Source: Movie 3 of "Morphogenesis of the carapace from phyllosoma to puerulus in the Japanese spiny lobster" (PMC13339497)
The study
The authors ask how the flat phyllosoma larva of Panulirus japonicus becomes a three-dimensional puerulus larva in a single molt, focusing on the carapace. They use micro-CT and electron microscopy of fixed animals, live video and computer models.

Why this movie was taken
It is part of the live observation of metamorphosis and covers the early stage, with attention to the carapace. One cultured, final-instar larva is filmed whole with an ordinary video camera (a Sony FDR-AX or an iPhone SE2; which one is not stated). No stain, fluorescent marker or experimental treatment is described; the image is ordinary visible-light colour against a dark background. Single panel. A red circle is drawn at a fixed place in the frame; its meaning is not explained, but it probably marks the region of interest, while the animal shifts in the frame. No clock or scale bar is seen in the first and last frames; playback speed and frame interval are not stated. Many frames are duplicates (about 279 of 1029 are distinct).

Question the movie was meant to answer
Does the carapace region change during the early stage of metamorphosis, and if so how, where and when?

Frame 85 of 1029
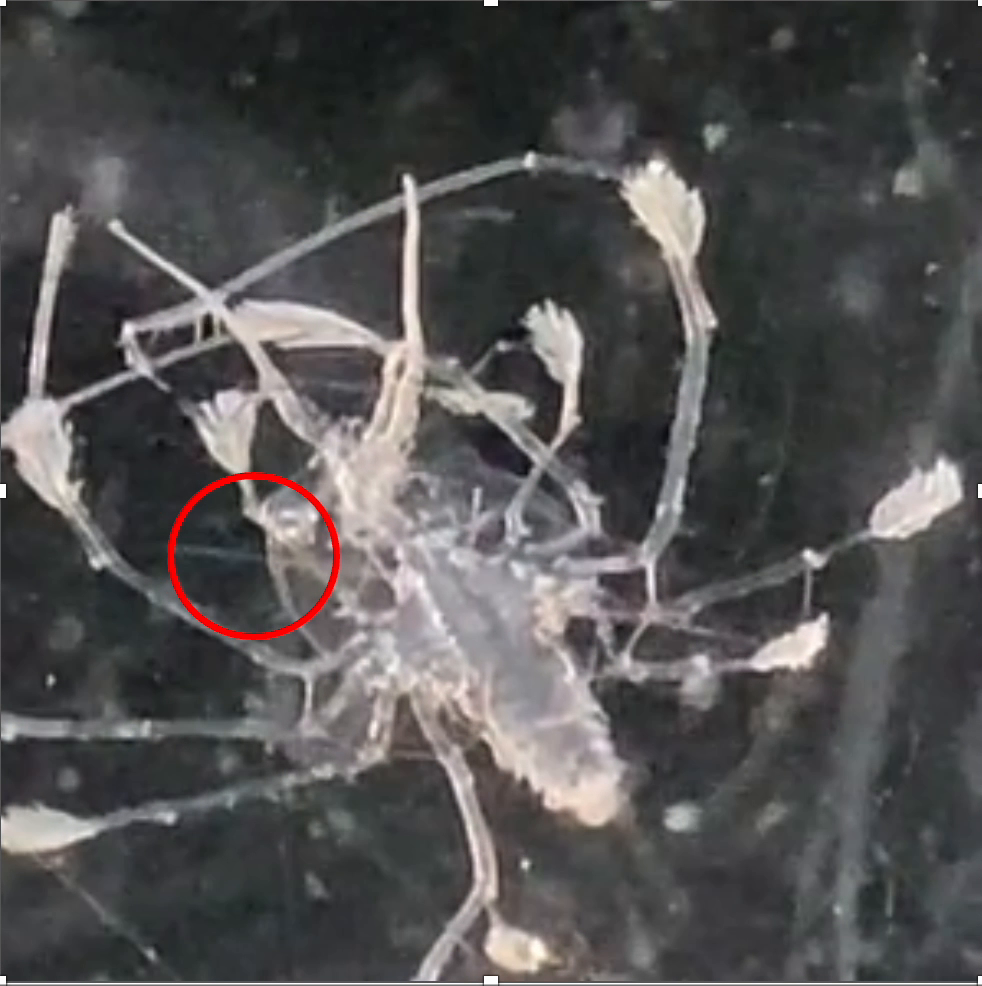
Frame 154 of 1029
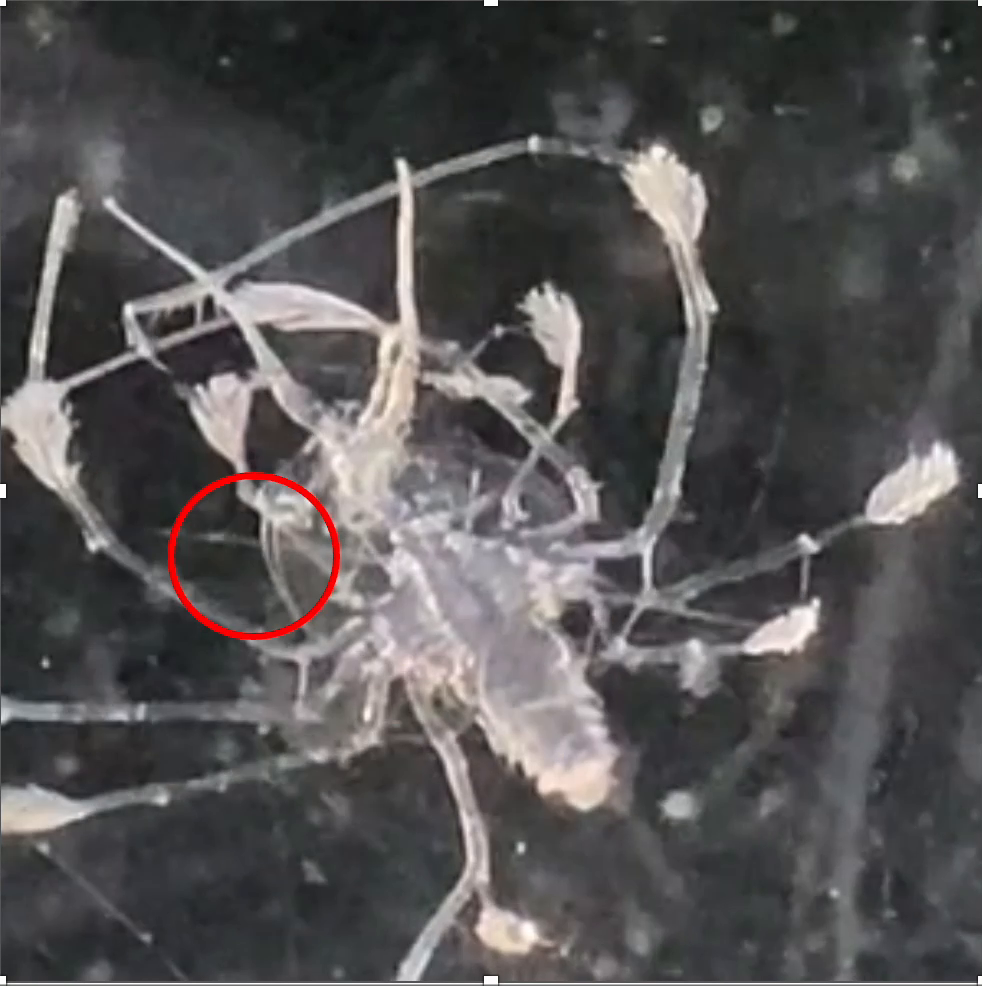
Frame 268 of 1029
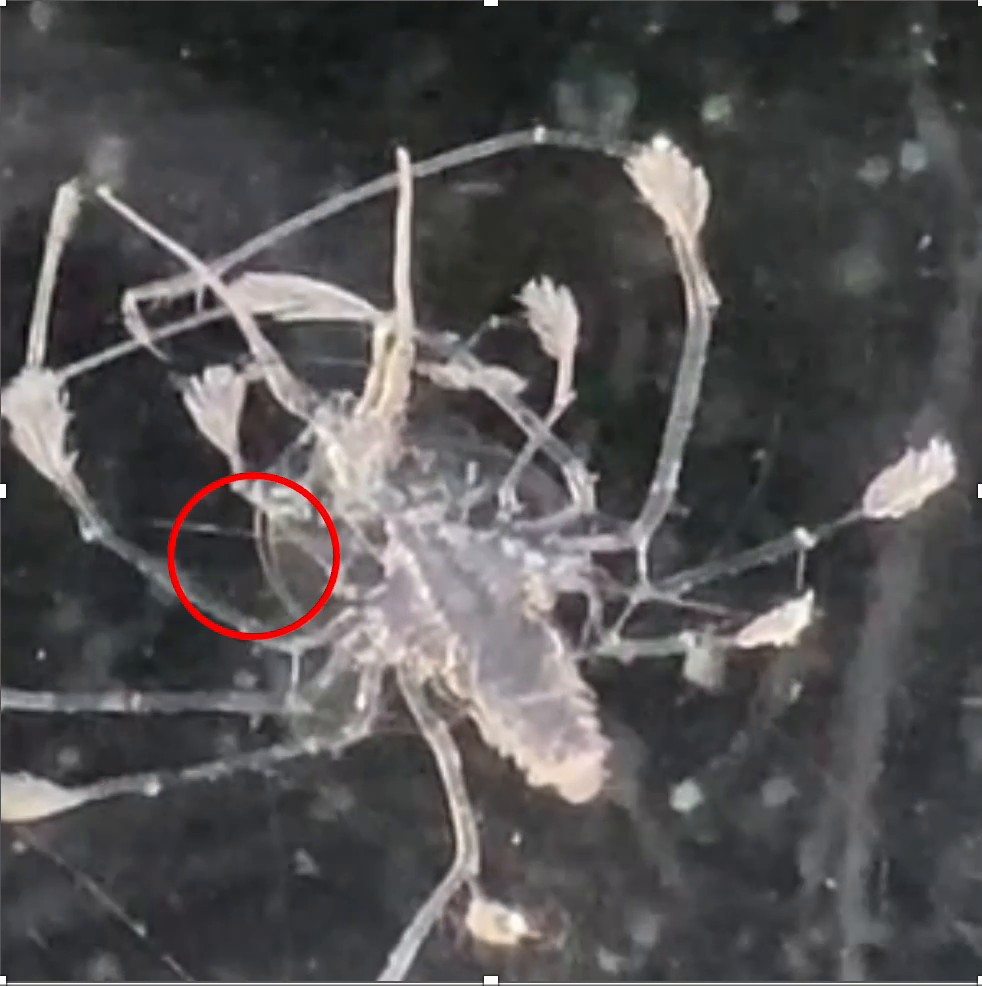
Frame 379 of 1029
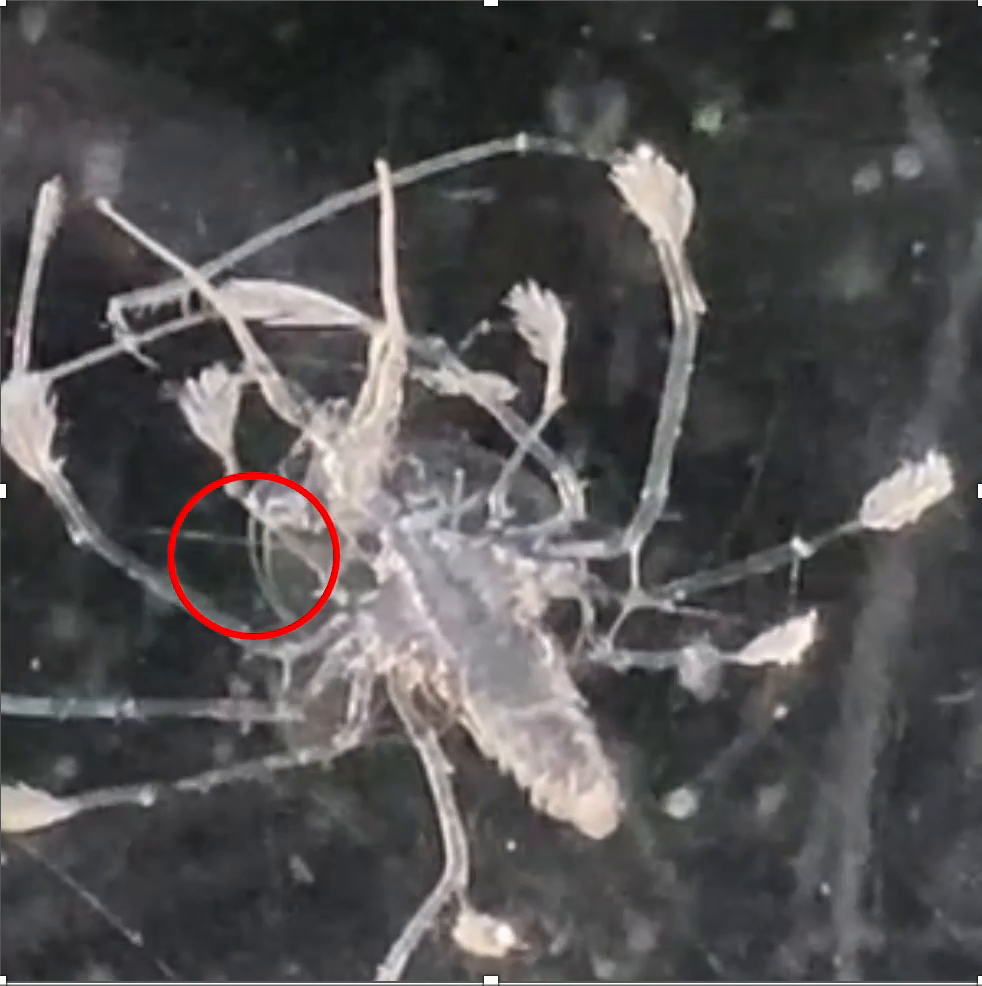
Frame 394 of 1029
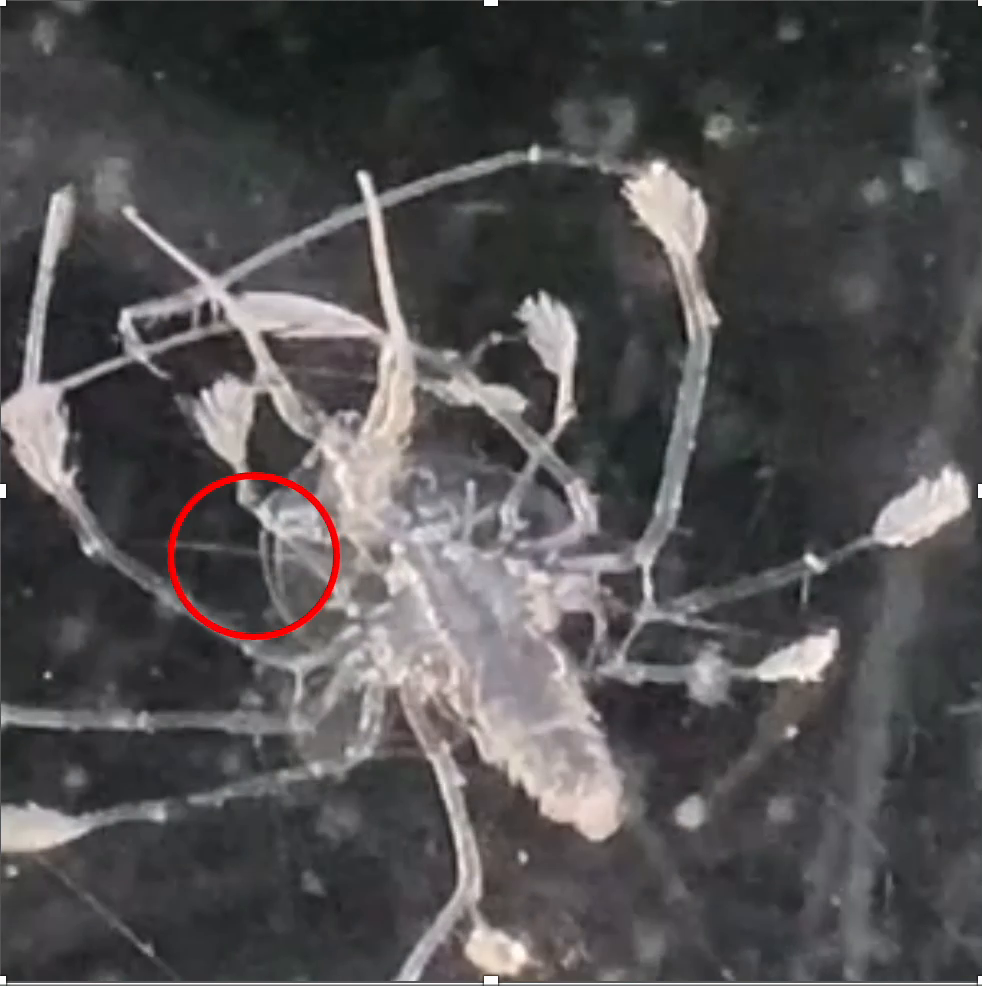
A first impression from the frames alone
One shield margin becomes two lines that separate before any obvious body movement. The margin reads as one edge at frame 1, is faintly double by about 103, and is clearly double by 154 to 268. The outer line keeps its curve and the gap narrows toward the leg bases. Most of the widening precedes the first abdominal extension. Known crustacean premolt detachment of epidermis from old cuticle makes tissue withdrawal plausible. If so, it may start locally beside the head and need no visible muscular effort.

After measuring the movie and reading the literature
Larval skin peels from its old shell
As one flat spiny lobster larva starts to change shape, the edge of its shield beside the head turns from one line into two that move apart, which the authors filmed and reported as living skin leaving the old shell.

What could not be tested comes first. There is no depth imaging, no tissue marker, the opposite margin is hidden by limbs, and no intact larva is filmed at this scale. So the identity of the two lines is inferred. One measurement also went against the simple reading: which line moves depends on the landmark. Up to the first abdominal extension, relative to the exopod base the outer line moves outward 6 pixels and the inner stays; relative to a leg fork the inner moves in 5.

What is seen is plain, in one margin of one animal. A phyllosoma is a nearly transparent leaf that must leave its flat cuticle to become a shrimp-shaped puerulus. Beside the head a single edge about 8 pixels wide becomes two lines. Their gap is 5.5 pixels at frames 61-84, 8.9 at 126-155, 10.9 at 270-305 and 17.1 at the end. It is narrower further back, where the lines also become separable later; that may be a front moving backward or only a resolution limit.

Focus is not the cause: a nearby leg keeps its width. Large posture changes are not either: neither of two abdominal extensions gives a visible step in the gap. But slow pose measures drift with the gap, and the paper's own section shows a hooked shield rim. Slow unrolling or tilt of that rim is therefore a live rival, about 17 percent.

The timing claim must be cut back. About 64 percent of the final gap at the front precedes the first extension, near half after removing the fit floor, and less further back. A small pose change coincides with the first opening. Nothing here tests whether muscle is involved.

In Movie 2 paired lines appear, and later an inner outline lies clearly inside the old shield. This favours tissue leaving the cuticle, at about 78 percent. A faint second line may already be present earlier there.

The source paper reports this event. It says the epithelium first detached from the old cuticle and contracted, citing this movie, and Figure 2b and 2e draw the separation beside the head, with pumping later. Figures 1, 3 and 4 do not plot it. The nearest other opened work follows slower gland retraction in a related lobster, a different event.

So the doubling is real, its main interpretation is already published, and 'local, without muscular effort' remains untested. What is added is one gap curve and a caution about which line moves.

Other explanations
1) Tilt or unrolling of a curled rim, so that two faces or fold edges of one shield come apart in projection: about 17%. For: hooked rim in micro-CT section (Fig. 1b; freeze-dried, so perhaps distorted); outer line moving outward relative to exopod and thorax; in frames 127-305 the exopod-fork distance falls 3% (rho with gap -0.57) and the exopod-right leg distance rises 1.5% (rho 0.76); later, frames 458-830, rho with the exopod-fork distance is about 0.7. All of these trend in time, so correlation alone does not decide. Against: the two largest posture changes leave no step.

2) A limb or seta over the shield: about 4%. For: the late inner line looks like a short spike. Against: early on it is merged with the margin.

3) Focus or compression doubling: about 1%. Against: stable leg width, gap varying along one edge.

Muscle pull versus epithelial contraction versus fluid movement is a separate, untested question.

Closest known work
PMC13339497 (source, opened): nearest; same movie, event and interpretation. Left as new: only a gap-time curve from one margin, and the finding that which line moves is reference-dependent.

PMC4550925 (opened): Sagmariasus verreauxi; the digestive gland retracts from the shield edge over hours to days. Same larval stage and shield, different tissue and time scale.

PMC6391395 (opened): S. verreauxi larval cuticle; no live detachment in the passages read.

Source reference 14 (live organ movements at metamorphosis) was not read. Separation of epidermis from old cuticle before molting is established arthropod knowledge.

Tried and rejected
My earlier statement that the outer line stays fixed was wrong and is withdrawn. Single-Gaussian width fails once two lines exist (5-35 px). The two-Gaussian fit has a floor of about 4 px, and its front-position median is wrong in frames 406-457 (3.3 px), so peaks were used as a check. At 130 px the fit is unstable in frames 61-84 (10.0 px) and the gap is not monotonic there. The landmark called 'telson' lies beyond the abdomen tip, so it is an index only. Leg-width control medians are stable, but single fits fail in some frames (up to 35 px). Opposite margin not measurable. Literature searches gave no independent live record.

